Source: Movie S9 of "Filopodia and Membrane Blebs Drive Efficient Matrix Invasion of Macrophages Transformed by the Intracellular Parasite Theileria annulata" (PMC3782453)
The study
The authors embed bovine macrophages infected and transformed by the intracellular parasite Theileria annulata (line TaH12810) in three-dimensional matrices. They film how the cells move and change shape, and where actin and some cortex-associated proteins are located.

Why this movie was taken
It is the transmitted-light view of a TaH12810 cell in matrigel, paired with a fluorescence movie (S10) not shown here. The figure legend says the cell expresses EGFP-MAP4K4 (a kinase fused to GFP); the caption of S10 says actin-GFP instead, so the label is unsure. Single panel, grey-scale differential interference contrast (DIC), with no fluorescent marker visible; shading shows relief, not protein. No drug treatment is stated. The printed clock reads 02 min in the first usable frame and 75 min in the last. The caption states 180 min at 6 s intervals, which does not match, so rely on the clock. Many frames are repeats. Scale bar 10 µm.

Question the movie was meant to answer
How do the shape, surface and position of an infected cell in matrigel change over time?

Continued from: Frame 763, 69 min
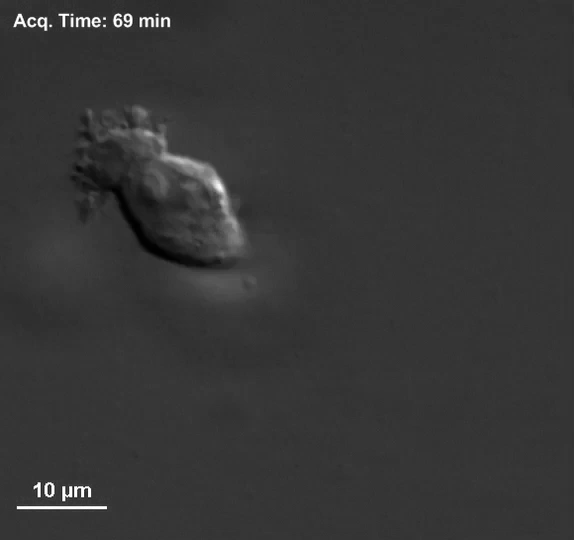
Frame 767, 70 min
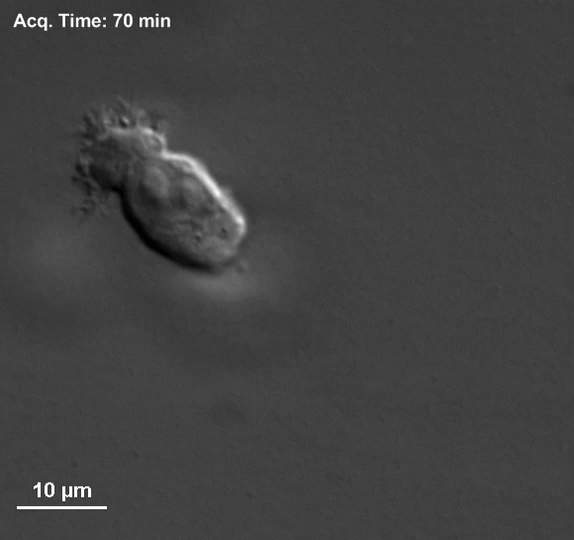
The cell flattens its flank shoulder and refills the stretch nearer the pole, redistributing its volume without travelling. Near the waist the flank draws in by roughly 1–1.5 µm and becomes smooth and nearly straight. Farther along it moves outward by a similar amount, forming a blunt corner at the pole. Actomyosin rebuilt under the shoulder probably recaptured the membrane and squeezed cytosol toward weaker cortex, although rolling of the body could contribute.

The speck now lies almost 2 µm closer to the crown, nearly touching the cell, while the waist holds still. So large a return within about 15–30 seconds favours a tether to the membrane, although gel pulled by the cell, or a different particle, remains possible.

Two rounded bodies show within the smooth compartment, perhaps nucleoli or nuclear lobes, though sharper focus probably helps reveal them and the schizont cannot be identified. The crown's stubs give way to many fine, branching-looking spikes, consistent with actin turnover on an anchored base, but sharper focus may exaggerate this.

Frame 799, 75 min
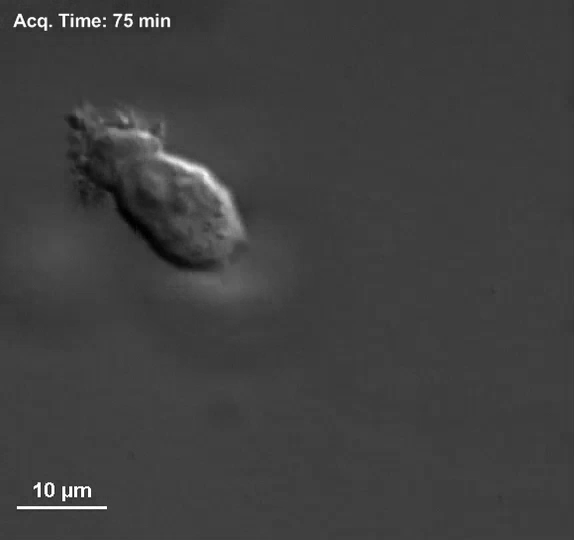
The cell runs through one more filling, blebbing and smoothing cycle, and the movie ends with its slow crown-first creep still small beside its shape changes. The corner at its blunt pole rounds out by 71 min, then both flanks become uneven. At 72 min small, blurred lobes stand about 2 µm off one flank beside a notch, and by 73 min they are gone and the flank is smooth. This fits brief blebs at weak cortex recaptured by actomyosin, partly outside the focal plane. The pole flattens, rounds again at 74 min, then pushes out a small knob at one corner by 75 min.

The speck stands clear of the pole at 73 min but cannot be picked out separately at 75 min, so tether or debris stays unresolved.

The crown extends slender spikes of about 3–4 µm at 71 min, then gathers into knobby clusters, probably through actin turnover. Its base and the waist end less than 1 µm outward, and marks in the gel near the cell move the same way, so this interval alone shows no travel. Over the whole movie, however, crown, waist and body have each moved about 4 µm crown-first, and about 2 µm more than the nearby gel marks. The crown is therefore probably the leading end, gripping the gel loosely enough to creep, rather than a fixed anchor.

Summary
This infected macrophage keeps two surface machines at opposite ends. One end carries a crown of spikes and fingers, remodelled throughout, probably by actin turnover. The body and blunt pole bleb: pressure from cortical contraction probably lifts membrane off weak cortex, and rebuilt actomyosin recaptures it, the cycle described for other blebbing cells (PMC9337749). At 8, 9 and 12 min, blisters on the flank behind the waist showed an inner line consistent with old cortex. At 17 min the pole briefly drew out and swung by 2–3 µm. A hood capped it at 21 min, and repeated rounds of filling, creasing and smoothing followed from about 29 to 75 min. On average the body became about 1 µm shorter and slightly under 1 µm wider.

The cell also creeps. Each interval shows too little movement to notice, but from 2 to 75 min crown, waist and body moved about 4 µm crown-first. Marks in the gel near the cell moved about 1.8 µm the same way, nearly all after 46 min, leaving about 2.2–2.4 µm of net advance.

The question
The cell keeps its polarity while changing its surface constantly. Blebs come and go on the flanks and blunt pole, often within about a minute, and the crown switches between spikes and knobby fingers. Frames at 8–9, 12, 17, 21, 52–55 and 65–70 min show this clearly. Position changes slowly. Up to 46 min the crown advances almost 2 µm while field marks shift only about 0.3 µm, arguing against stage drift. After that the marks follow the cell, and those near it shift about twice as far as distant ones, so this is not a simple stage shift: the gel may be deforming, though a focus change could contribute. The speck near the pole hops by 1 µm or more within seconds, so it is not fixed, but its nature stays open. The movie answers shape and surface clearly, position partly, and mechanism not at all, because DIC cannot identify actin, myosin or MAP4K4.

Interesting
1. The cell creeps crown-first while its largest blebs form at the sides and rear. Crown fingers may pull on the gel, with blebs merely venting pressure. In the paired fluorescence movie (S10) the GFP fusion is more than twice as bright at the crown as in the body, though thickness may add to this and the label is uncertain. MAP4K4 is reported at the leading edge of matrix-invading infected cells (PMC3953445), which fits the crown as the front. I am fairly sure of the movement and unsure of its cause. Beads in the matrigel would separate traction from gel drift, and blocking Arp2/3, formins or integrins would test the crown's role.

2. The waist moves outward with the cell, by about 2.4 µm relative to gel marks. A fixed gel pore would stay behind as the body passed through, so a cortical ring, or the edge of a nucleus-like compartment, may set it. Another cell of this set (S14) behaves differently: its body squeezes almost entirely through a waist toward the spiked end in about 27 min, while that waist stays within about 1 µm, as a gel pore would. Confidence is low to moderate, since gel right beside the cell may move more than the marks. Imaging myosin, nucleus and labelled matrix together would test it.

3. Blebs recur behind the waist at 8, 9 and 12 min, on the opposite flank from 14 to 18 min, and near the tip at 48–53 min. Cortex-membrane linkage may stay weak at each site for minutes. Confidence is moderate, given few events per site. Imaging ezrin, actin and membrane, with blebbistatin treatment, would test it.

